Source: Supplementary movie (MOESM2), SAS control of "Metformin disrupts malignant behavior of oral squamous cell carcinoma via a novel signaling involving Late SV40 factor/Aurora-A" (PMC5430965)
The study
The authors treat human oral cancer cell lines with metformin, a type 2 diabetes drug, and test what it does to their growth, migration and invasion in culture and to tumours in mice. They also examine the proteins Aurora-A and LSF.

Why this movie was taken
It is the control of a pair; the other movie shows SAS cells in 10 mM metformin. Asynchronous SAS cells (an oral cancer line) were seeded on chambered cover-glass for 24 hours, then given, according to the methods, PBS without metformin as the control. They were kept in normal growth conditions on an inverted microscope. The frames are a single greyscale panel that looks like transmitted light with relief contrast; no fluorescent marker is mentioned for this movie. The methods state one image every 30 min; there are 84 frames, but no clock is printed, so the total duration is not confirmed. Scale bar 0.1 mm.

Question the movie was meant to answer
How does a population of SAS cells behave and change in number over time without the drug, as a baseline for comparison with metformin-treated cells?

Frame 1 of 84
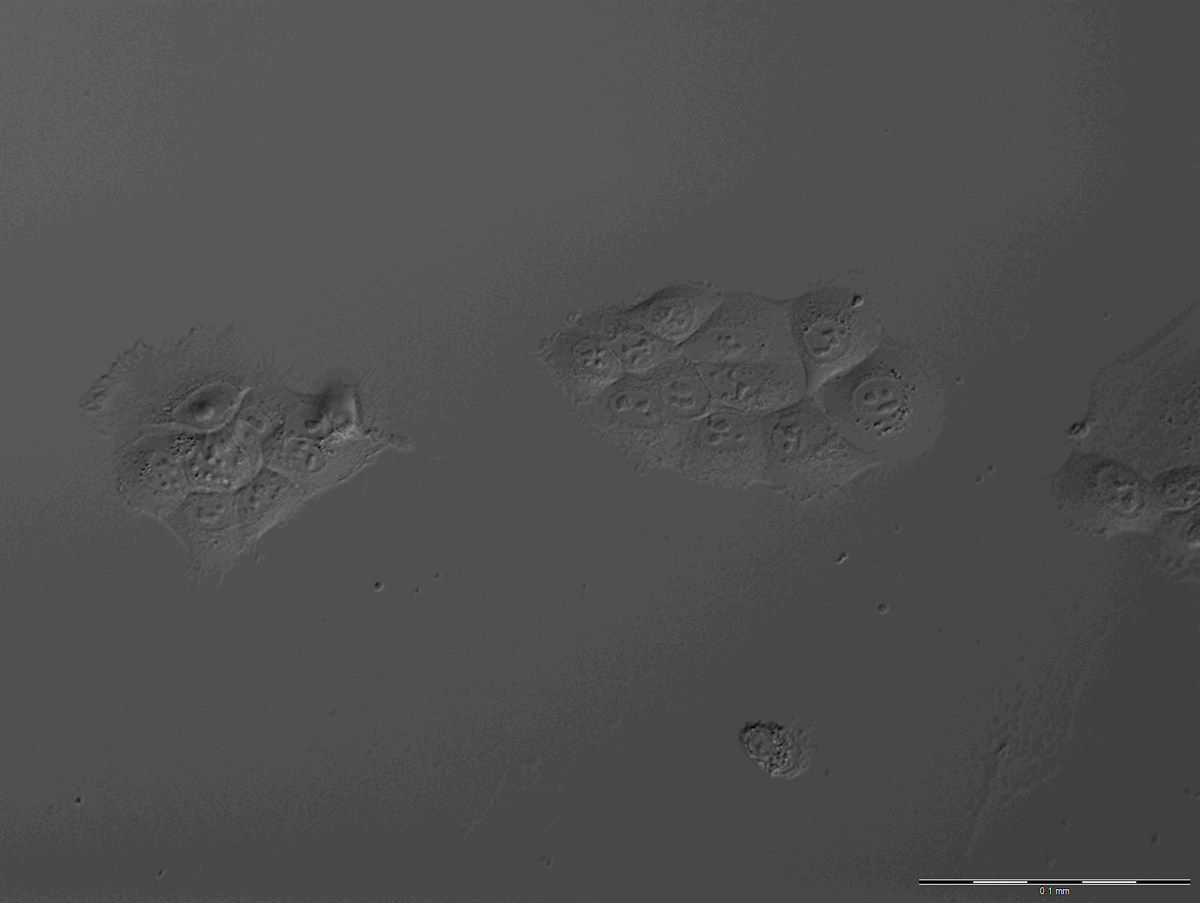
SAS cells are oral squamous carcinoma cells that keep part of their epithelial character: they hold onto their neighbours and grow as flat islands. Such an island enlarges when its cells grow and divide, and it spreads or shifts when rim cells push out actin-driven lamellae and grip the glass. In culture, each dividing cell normally rounds up, segregates its chromosomes and flattens again as two daughters. Aurora-A, one of the proteins in the study, helps build the mitotic spindle, so the timing and success of division matter here. This PBS control sets the undisturbed rate of division, movement and loss against which metformin will be judged.

About a day after seeding, the population is sparse and in islands: roughly eleven cells in the central one, seven or eight in the left one, part of another at the right, and a small, granular solitary cell below. Nearly all readable nuclei have an intact outline and several prominent nucleoli, so these cells are in interphase and probably making ribosomes actively. No clear mitotic figure is visible, although a few cells in the left island stand taller. Close cell-cell borders inside the islands and thin, ragged lamellae at their rims show attached, spread cells with ample free glass to colonise. Granules around some nuclei are probably vesicles or lipid droplets.

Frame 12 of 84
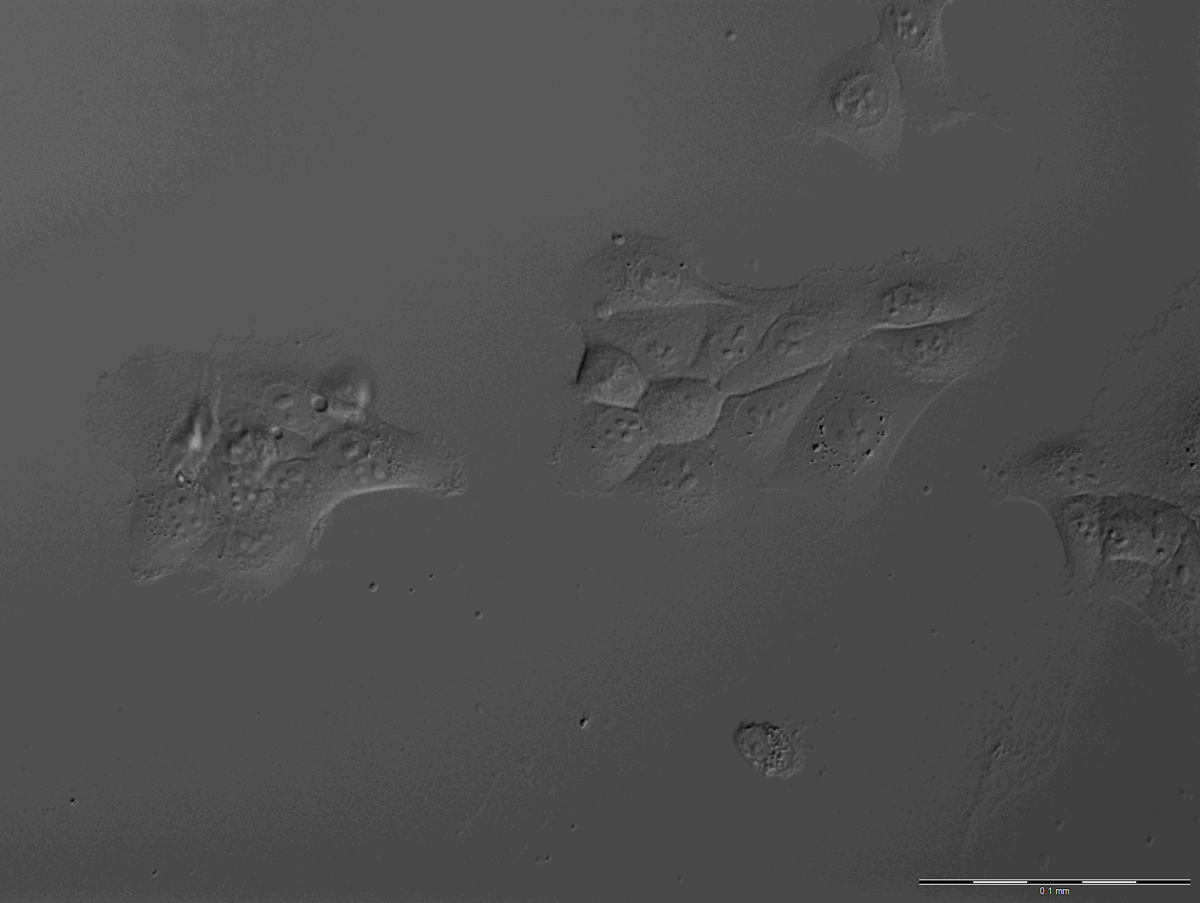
The population is now cycling and rearranging at the same time. In the central island, the neighbour of the cell ringed by perinuclear granules rounds up with a band across its middle, probably a metaphase plate. One frame later two daughters lie side by side, and in the next their nuclei have re-formed, so rounding through separation took about 1 h or less at the stated 30 min interval. The daughters stay in contact while moving to the island's free edge behind a broad ruffled lamella, and the island rises from about eleven to twelve cells. A rounded doublet in the right island also flattens again, probably a second division. Two other central cells have now thickened and lost visible nucleoli, suggesting mitotic entry.

Cells exchange positions within the central island, so its junctions must be remodelled rather than fixed. The left island pulls out a long protrusion with a taut, concave edge, consistent with actomyosin tension between adhesions. A lone cell migrates in from above, spreads and is joined by another, so not every gain is a birth. The solitary granular cell barely changes.

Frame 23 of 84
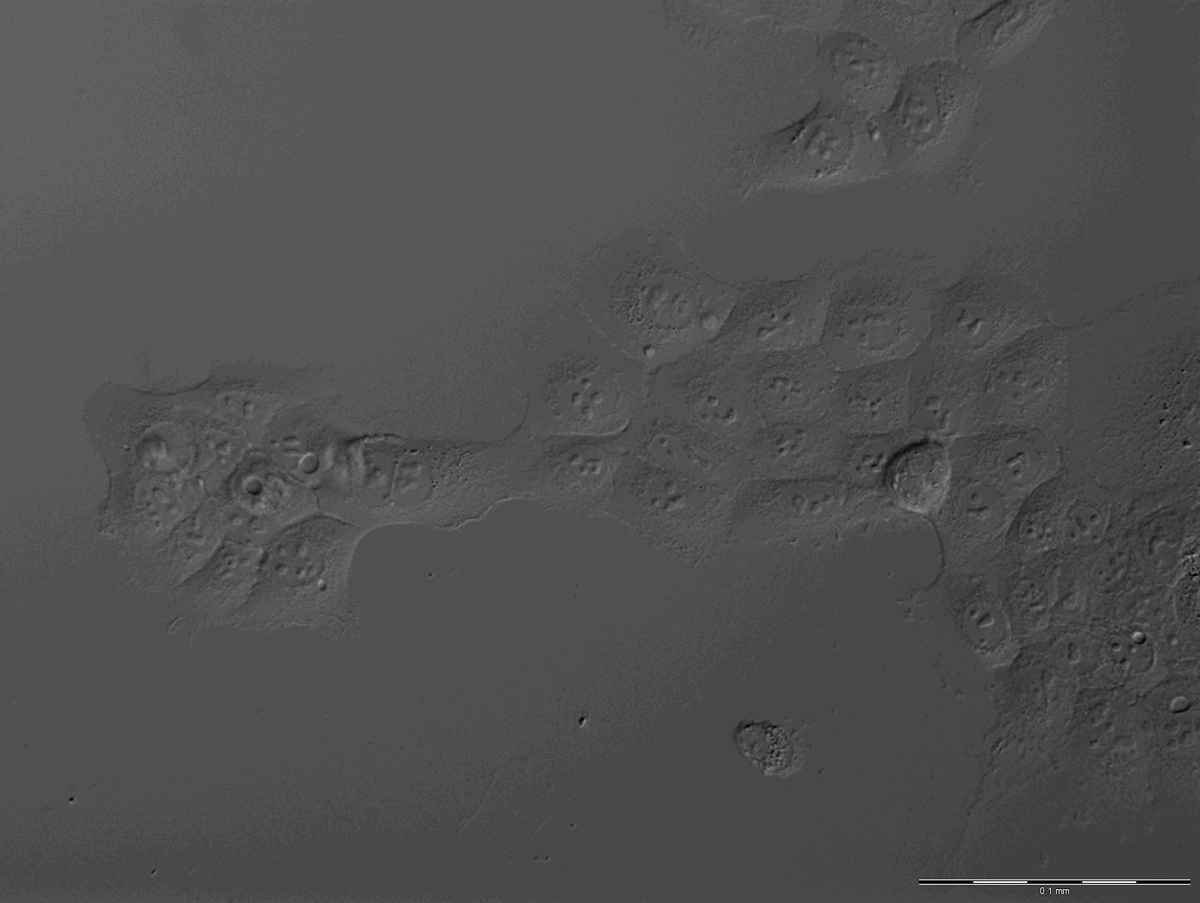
The islands are joining into one sheet while division continues inside it. Cells of the right island advance across free glass and meet the central island, then the left island's protrusion bridges the remaining gap, so adhesive rims stay joined after contact rather than retreating. Probably cadherin junctions form as the lamellae overlap.

Two further central cells thicken in turn, and each is replaced by a pair of small, close nuclei, consistent with division. The two suspected mitotic cells of the last note have flattened too, supporting that reading. The central area now holds nearly twenty cells, but some are recruits from the right. Its stretched cells have become a more even, polygonal monolayer, probably as new junctions balance tension.

The cell with perinuclear granules first contracts as its granules cluster, and the round cell now at that site is probably the same one entering mitosis; death remains possible until daughters appear. Above, a migrating cell elongates, bends and respreads within a growing group. The solitary granular cell neither moves nor divides.

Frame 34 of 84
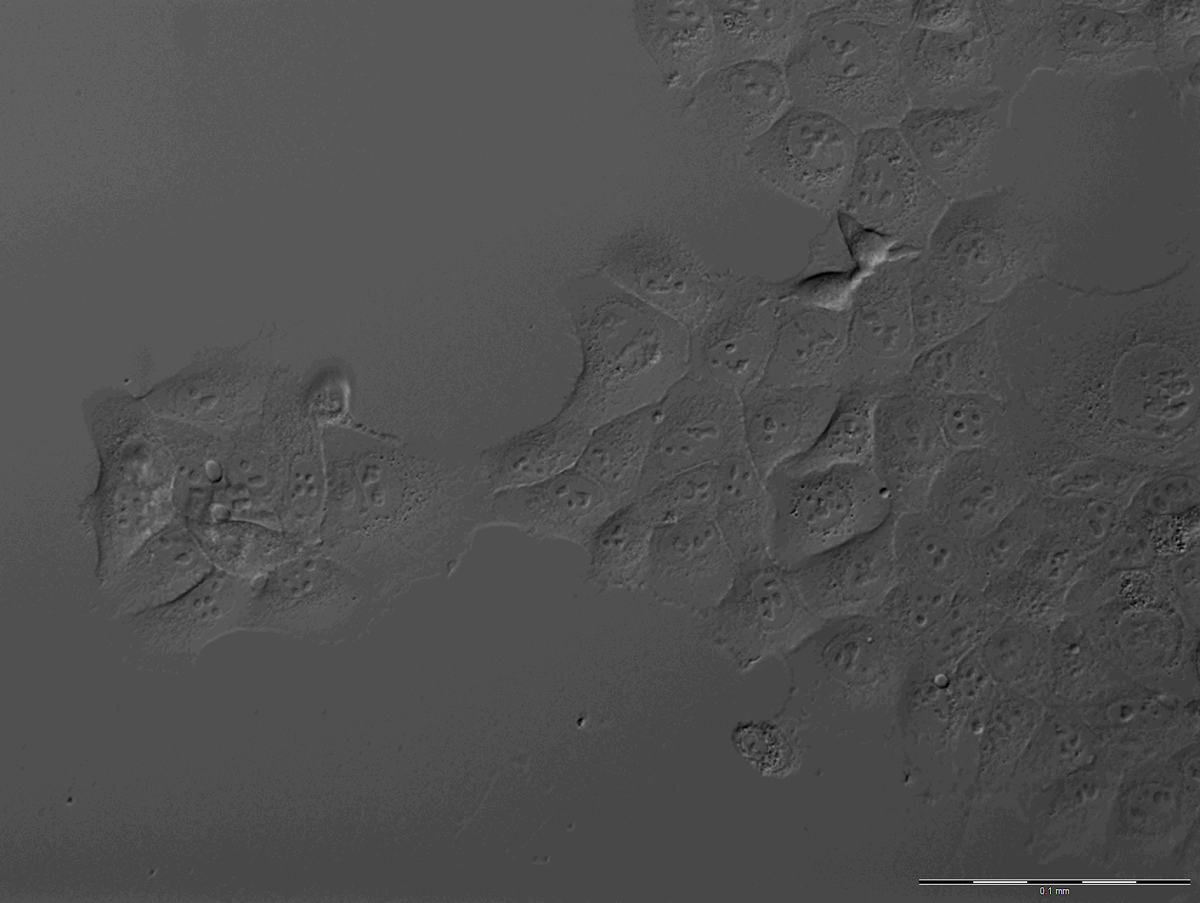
The population is now expanding mainly through a cluster of divisions inside a sheet that keeps its contacts. The round cell was mitotic, not dying: it stays round for about 2 h, longer than its neighbours, then becomes two daughters. Both respread carrying perinuclear granules, which supports its identity as the granular cell and shows that its granules were shared out. At the tip facing the left island, two more cells round up. One becomes a clear round doublet and the other probably yields the elongated pair beside it, and all are flat again within two frames. Several rounded cells to the right do the same, so spindle assembly and cytokinesis appear to succeed routinely here.

The upper group meets the central sheet and joins it. A thick, angular pair at that junction is probably newly separated daughters starting to respread.

The left island stays compact and linked by a thin bridge, but it also divides: a cell at its lower rim rounds into a sphere, becomes a thick pair one frame later and flattens into nucleated cells. One raised rim cell there remains poorly spread without dividing. The solitary granular cell is still inert as the sheet approaches.

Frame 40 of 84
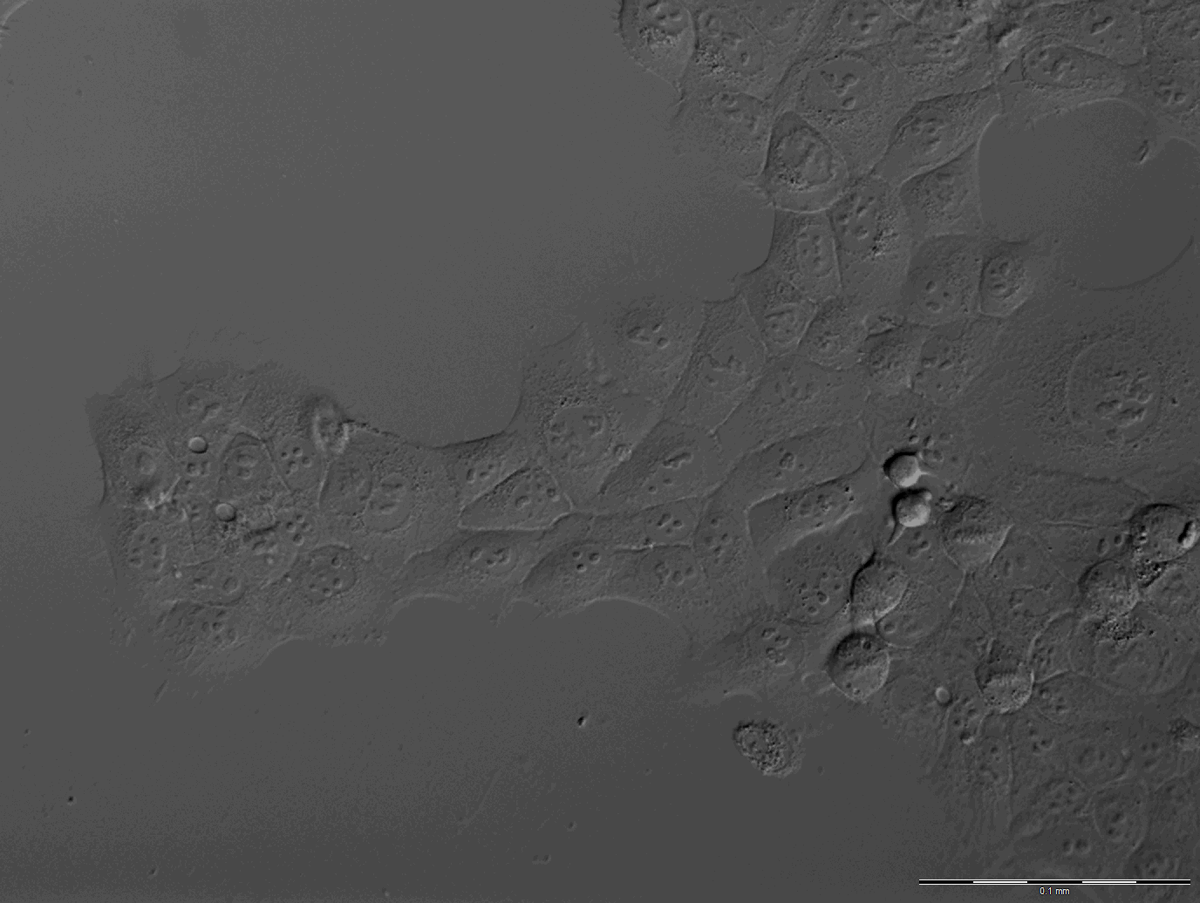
A run of divisions passes through the sheet where the upper group joined it, and each one is brief. The angular pair respreads into flat cells within one frame, supporting its reading as new daughters. Beside it another linked pair appears and flattens. A neighbour that has thickened in one frame is two small spheres in the next; a cell below is round at that point and is itself two spheres now, while the first pair has already flattened. Rounding through cytokinesis thus takes about 1 h or less at the stated interval. Retraction fibres tether the daughters, probably guiding respreading into the same space. Several more cells have just rounded below and to the right, but their outcome is open.

The left island has flattened, and its bridge is now several cells wide as elongated central cells move in. One giant cell at the right, its nucleus roughly twice the usual width, has not divided; it is probably polyploid, perhaps from an earlier failed division. The solitary granular cell remains inert.

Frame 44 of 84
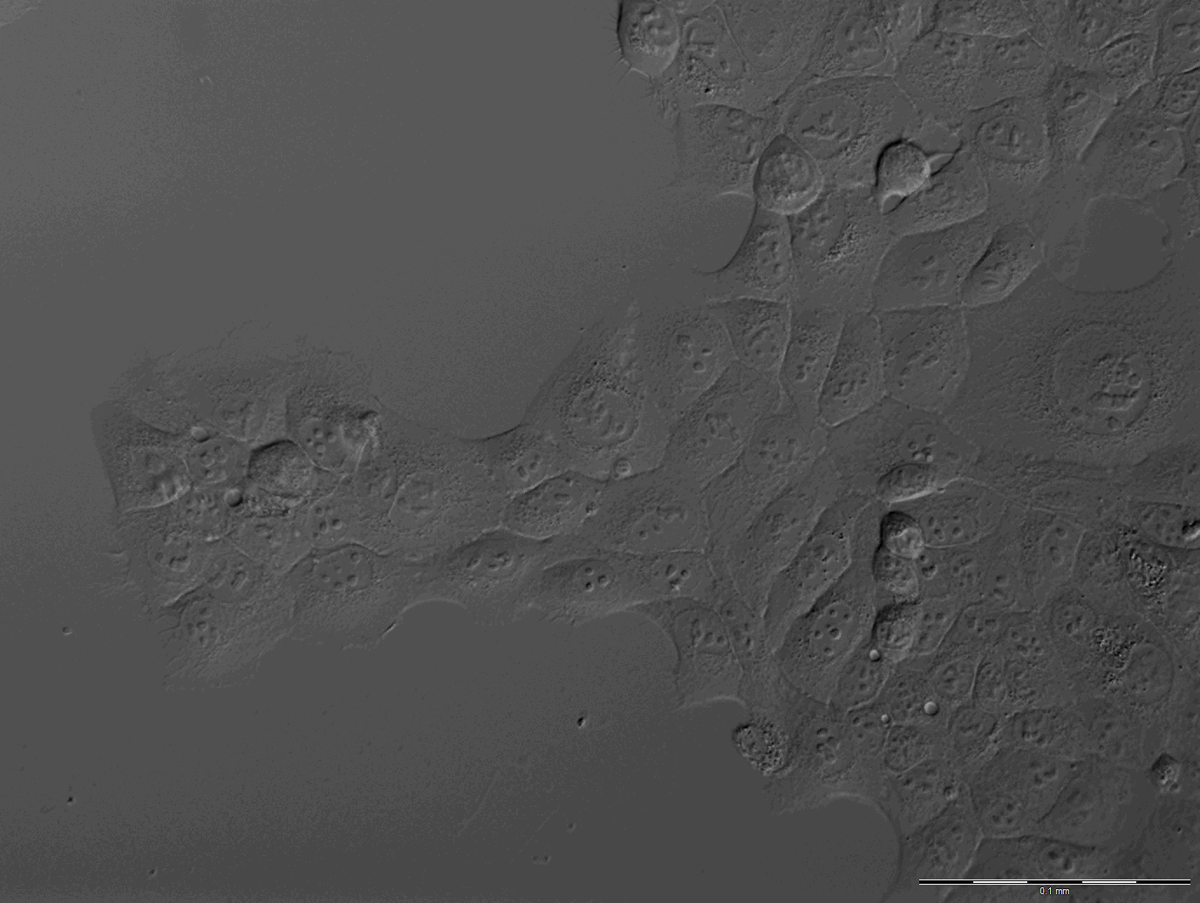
Division itself is quick here, but respreading is now the slower, more variable step. The two spherical daughters separate: one becomes a lens wedged between flat neighbours, while the other remains raised four frames later (about 2 h). Just below, a round cell blebs and pinches in one frame, consistent with cortical contraction in cytokinesis. Its probable lower daughter flattens, while the upper side of this column stays piled up, probably because spread neighbours leave little glass to grip. The other rounded cells noted below and to the right have flattened, several into probable daughter pairs. A cell in the upper group has just rounded on retraction fibres, and a left-island cell has thickened and lost clear nucleoli, suggesting mitotic entry.

Free glass is also being filled: cells spread into the upper-right gap from its top and left, shrinking its width from about 80 to 40 µm, while the giant cell's border barely moves. The sheet now touches the solitary granular cell, which still does not spread or divide.

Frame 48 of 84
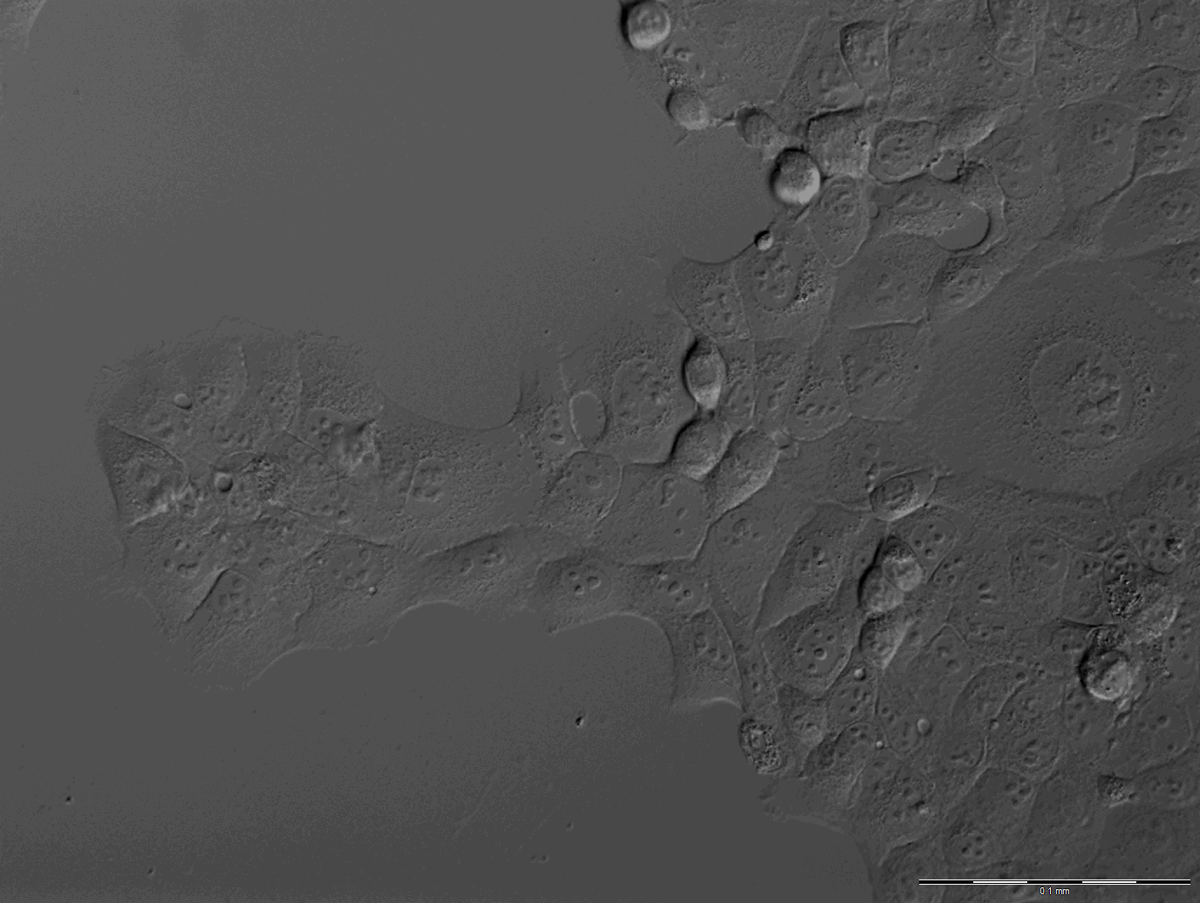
Many neighbouring cells are now entering and completing division close together in time, mostly along the sheet's free rim. The rounded upper cell blebs violently for one frame, which could have looked like death; two flat cells with small oval nuclei then occupy its site, so this was probably cytokinesis with strong cortical contraction. At the rim, a thickened cell becomes a sphere, then two linked daughters, in about 1 h. The raised cell beside it has rounded fully and stayed round, so its outcome is open. Three raised cells near the bridge probably include new daughters.

Rounding also pulls on the monolayer: the old upper-right gap has closed, but a smaller one opens where a neighbour rounds. That neighbour is replaced one frame later by two lower bodies, one on each side of the gap, so it has probably divided, and the gap shrinks as they respread. The thickened left-island cell has flattened, consistent with division. A granule-rich cell, possibly a descendant of the earlier one, has rounded at lower right. The piled column remains raised, though its uppermost lens-shaped cell shows a nucleus, so its delay is in respreading, not mitosis.

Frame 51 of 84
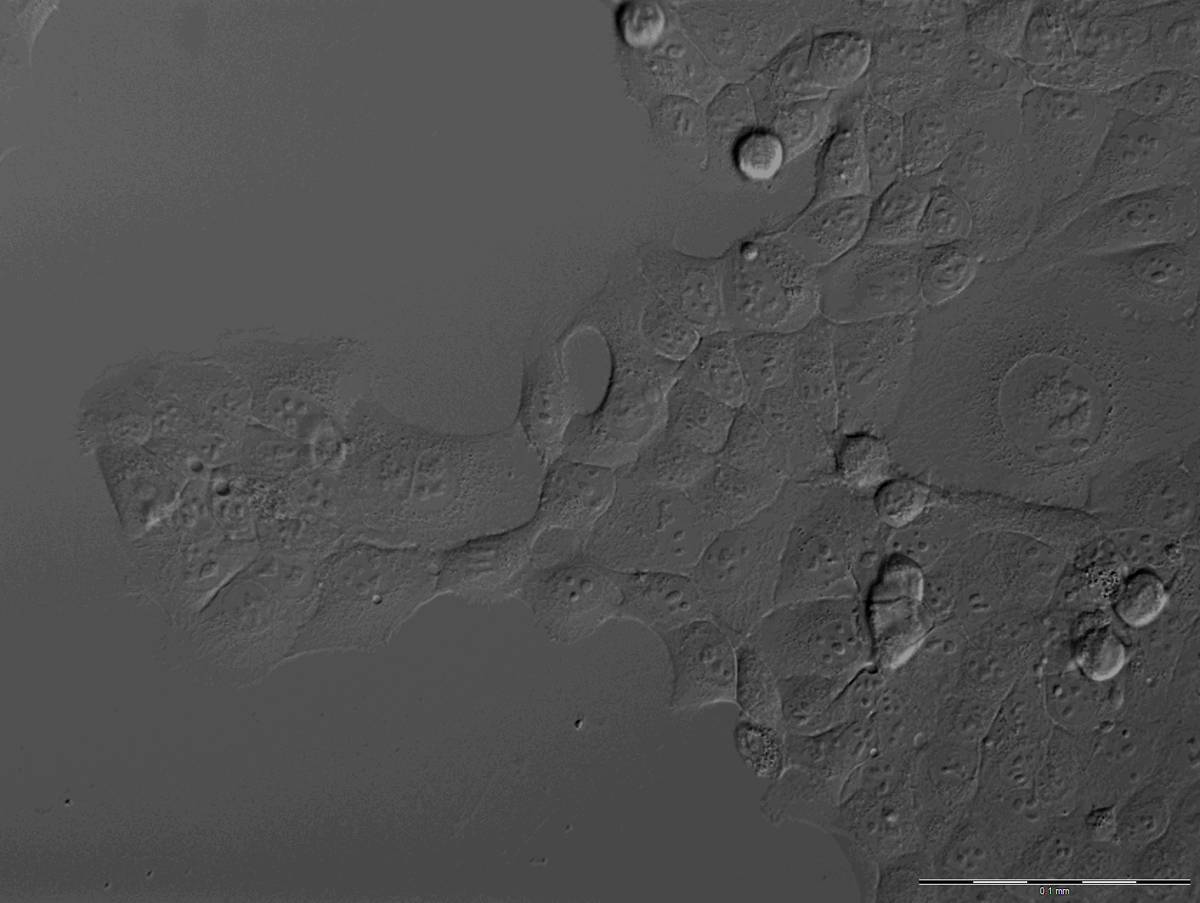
The sheet keeps producing daughters quickly, but one rounded cell now lags behind, so division time probably varies even without the drug. The linked rim daughters flatten within one frame, and the three raised cells near the bridge spread within about 1 h, each with a nucleus, supporting their reading as new daughters. Beside the long-rounded rim cell, a thickened neighbour becomes a sphere, blebs violently one frame later, then gives way to two nucleated cells, consistent with cytokinesis. The long-rounded cell itself stays spherical for all three intervals (about 1.5 h) and could be delayed in mitosis or failing. Another rounded cell, at the upper rim, is different: nucleolus-like bodies remain visible in it, so it is probably an interphase cell that is poorly spread.

Tension is redistributed as cells reshape: the small upper gap closes, while an oval opening in the bridge enlarges from about 20 to 30 µm long with a smooth edge, probably pulled open by its neighbours. A cell beside the giant one has just rounded, and two at lower right are round together, outcomes open. The piled column remains raised; the giant cell and the solitary granular cell still do not divide.

